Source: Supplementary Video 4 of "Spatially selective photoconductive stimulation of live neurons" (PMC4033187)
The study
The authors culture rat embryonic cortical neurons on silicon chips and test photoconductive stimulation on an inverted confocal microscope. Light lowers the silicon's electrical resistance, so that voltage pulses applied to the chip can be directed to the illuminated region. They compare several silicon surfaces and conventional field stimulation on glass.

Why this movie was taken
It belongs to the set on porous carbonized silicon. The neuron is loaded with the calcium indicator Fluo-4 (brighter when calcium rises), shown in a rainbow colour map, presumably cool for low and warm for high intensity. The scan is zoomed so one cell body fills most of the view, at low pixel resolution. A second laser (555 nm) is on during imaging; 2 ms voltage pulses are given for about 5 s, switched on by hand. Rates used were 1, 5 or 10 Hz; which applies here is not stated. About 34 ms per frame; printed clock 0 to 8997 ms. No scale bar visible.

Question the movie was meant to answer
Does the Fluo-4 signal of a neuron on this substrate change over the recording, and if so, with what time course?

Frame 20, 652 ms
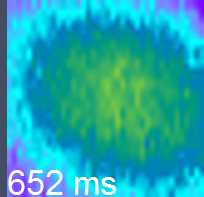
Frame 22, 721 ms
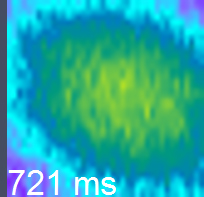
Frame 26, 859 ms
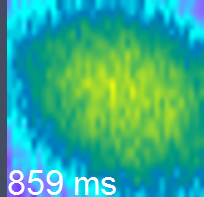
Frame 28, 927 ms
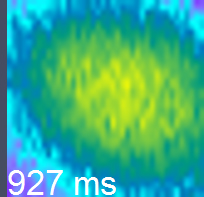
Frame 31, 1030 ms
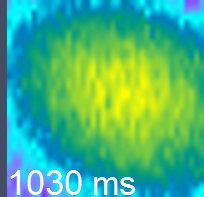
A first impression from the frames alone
The response changes form during the train: a small jump with a long climb first, larger jumps with immediate decline later. Seen: by colour-scale estimate, the first abrupt jump adds about 0.4 of baseline in one frame. A smooth climb then carries the signal to about 2.9 times baseline over almost 1 s. The second load jumps by about 0.9 and climbs for about half a second. From the third on, the jump is similar (0.8 to 0.9) but decline starts at once. Most of the first load is therefore delayed, while later loads are almost entirely immediate. Inference: a delayed process may be used up after two pulses. Besides ER release or a plateau depolarization, the first pulse could start reverberating synaptic activity in the cultured network, which then fails through synaptic depression. The notes do not consider that option. Faster removal at high calcium could also hide a persisting late supply. According to the notes, cells in the companion recordings decline well before their second step, so this may be specific to this cell.

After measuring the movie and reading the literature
First pulses give slow calcium climb, later don't
In one of four filmed neurons, given a pulse each second, calcium jumped a little and then kept rising for about a second after the first pulse and half a second after the second, but fell at once after pulses three to six; the film cannot show why.

What cannot be said comes first. The pattern is in one of four filmed cells, and no blocker, voltage or neighbouring-cell record exists, so its cause is untested.

In that cell the change of form is real. Six pulses arrive about one second apart. After pulse 1 the signal jumps by about 0.2 of baseline and climbs smoothly, time constant 0.43 s, to 1.79 times baseline. After pulse 2 it jumps by 0.39 and climbs for 0.45 s to 2.36. After pulses 3 to 6 it rises 0.2-0.3 and falls at once. The first reader saw the right pattern but overestimated sizes, because the colour map spreads low intensities over many colours. I recovered the scale from photon-like noise, consistently across movies.

The climb is unlikely to be a viewing artefact: it starts at pulses, against a falling baseline, with little clipping and stable cell width. A 5 px centroid shift leaves slight doubt. Every zone climbs, the centre most, so inward spread may contribute but is unlikely to be all.

It did not repeat. None of 12 responses in the field-stimulation and polished-silicon movies climbs this way; on oxidized silicon only the last two of six do, the reverse order. The paper's 37-cell mean for this substrate has a nearly flat first step. The authors' montage from this movie shows the continued rise without comment.

The proposal was a process used up after two pulses. Identical loads with removal that steepens at high calcium reproduce most of the change, so part of the missing later climb may be masked. Misfit is still six times noise. At matched delay the signal falls more slowly after pulse 3 than after pulse 4, although it is as high or higher; the slope order held in all 25 region and window combinations, which overlap and were chosen after seeing the trace. Supply therefore probably varies. It does not look simply exhausted: decline is slow after pulses 3 and 5, faster after 4 and 6, and the signal is flat for a second after the train.

Candidate sources are recurrent activity, prolonged depolarization, membrane leak from the higher voltage these chips needed, or store release. Reverberation with a weaker repeat is established in neuronal islands; store release grew with longer trains elsewhere. I lean to network or electrical activity at about 50%, as judgement. The smooth climb without spike steps, and jumps that are faster than in the other silicon movies, count against a plain spiking account.

Verdict: real, single-cell, possibly ordinary variability; mechanism open.

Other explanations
1. Drift, bleaching, clipping, colour map: the map distorted size, not shape. Pulse-locked onset, stable width, falling baseline and <=0.6% clipping speak against the rest; the 5 px centroid shift is the one measurement that leaves room. About 5%.
2. Identical supply plus one nonlinear removal law: gross form reproduced (rms 0.037), fails noise level and same-delay slope test. About 20% as sole cause.
3. Dye saturation with linear removal: rms 0.10; compresses a climb but does not give immediate decline. <5% alone.
4. Reverberating, then depressing synaptic activity. For: precedent in neuronal islands; carbonized chips recruit cells tens to 200 um away (Fig 5). Against: the climb is a smooth exponential, residual 0.0063 F0 equal to noise, no spike steps; late supply returns irregularly; no other cell recorded. About 35%.
5. Plateau depolarization or unresolved spikes of this cell: fits the smooth climb, no voltage. About 15%.
6. ER release used up: no store test; a check found ER release contributes to long but not short 9 Hz trains. About 20%.
7. Pulse-induced membrane leak: carbonized chips needed about 10 times the voltage. Row profiles show the jumps at frames 47 and 76 mostly complete within 2-4 five-pixel rows, a few ms at the stated 20 lines per frame, versus about 60-100 ms 10-90% rise in the two other silicon movies; so the fast part may not be an ordinary spike response. Against: later pulses give no net climb. About 20%.
8. Inward spread to the nucleus: as sole cause unlikely because edge zones also climb, but the centre-weighted climb over a uniform first jump (0.21-0.24 in all zones) fits a partial contribution; edge light may also be out-of-focus haze.

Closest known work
Nearest opened paper: PMC4446271 (opened in passages). In small hippocampal islands one stimulus gives a 1-4 s reverberating burst, shorter when repeated after 5 s; CNQX abolished bursting in slices. Same: long first response, weaker repeat. Differs: electrical recording, hippocampal cells, 5 s interval, no somatic calcium, no 1 Hz train. What is left as new: a one-second somatic Fluo-4 climb after the first pulse and a shorter one after the second of a 1 Hz train, in 1 cell.
PMC9795003 (opened in passages): delayed nuclear calcium and ER contribution in field-stimulated hippocampal cultures. Same: delayed component. Differs: 9 Hz trains, ER share appears with long trains.
PMC4033187 (source, opened): same movie, shown in a montage, not described.
PMC5567348 and PMC7304577 (abstract openings only, not opened): evoked bursts in rat cortical cultures; calcium-induced calcium release in hippocampal cells. Leads only.

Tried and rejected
Reading LUT step size from histogram peaks: ambiguous, replaced by noise-variance calibration. Equal-width colour segments: rejected, noise jumps several-fold between segments. Linear removal, and linear removal with dye saturation: poor fits; adding saturation to power removal did not help (rms 0.038). Freeing the fast or the slow load at each pulse gave rms 0.026 and 0.027, both free with linear removal 0.022: no model reaches noise, and the fits do not say which component changes. Rim-to-centre redistribution rejected only as sole cause. Spike steps in the climb: none seen, but at 34 ms per frame closely spaced spikes would not be resolved, and I ran no positive control. Searches for the same 1 Hz pattern found none; limited to titles and abstracts of open papers.

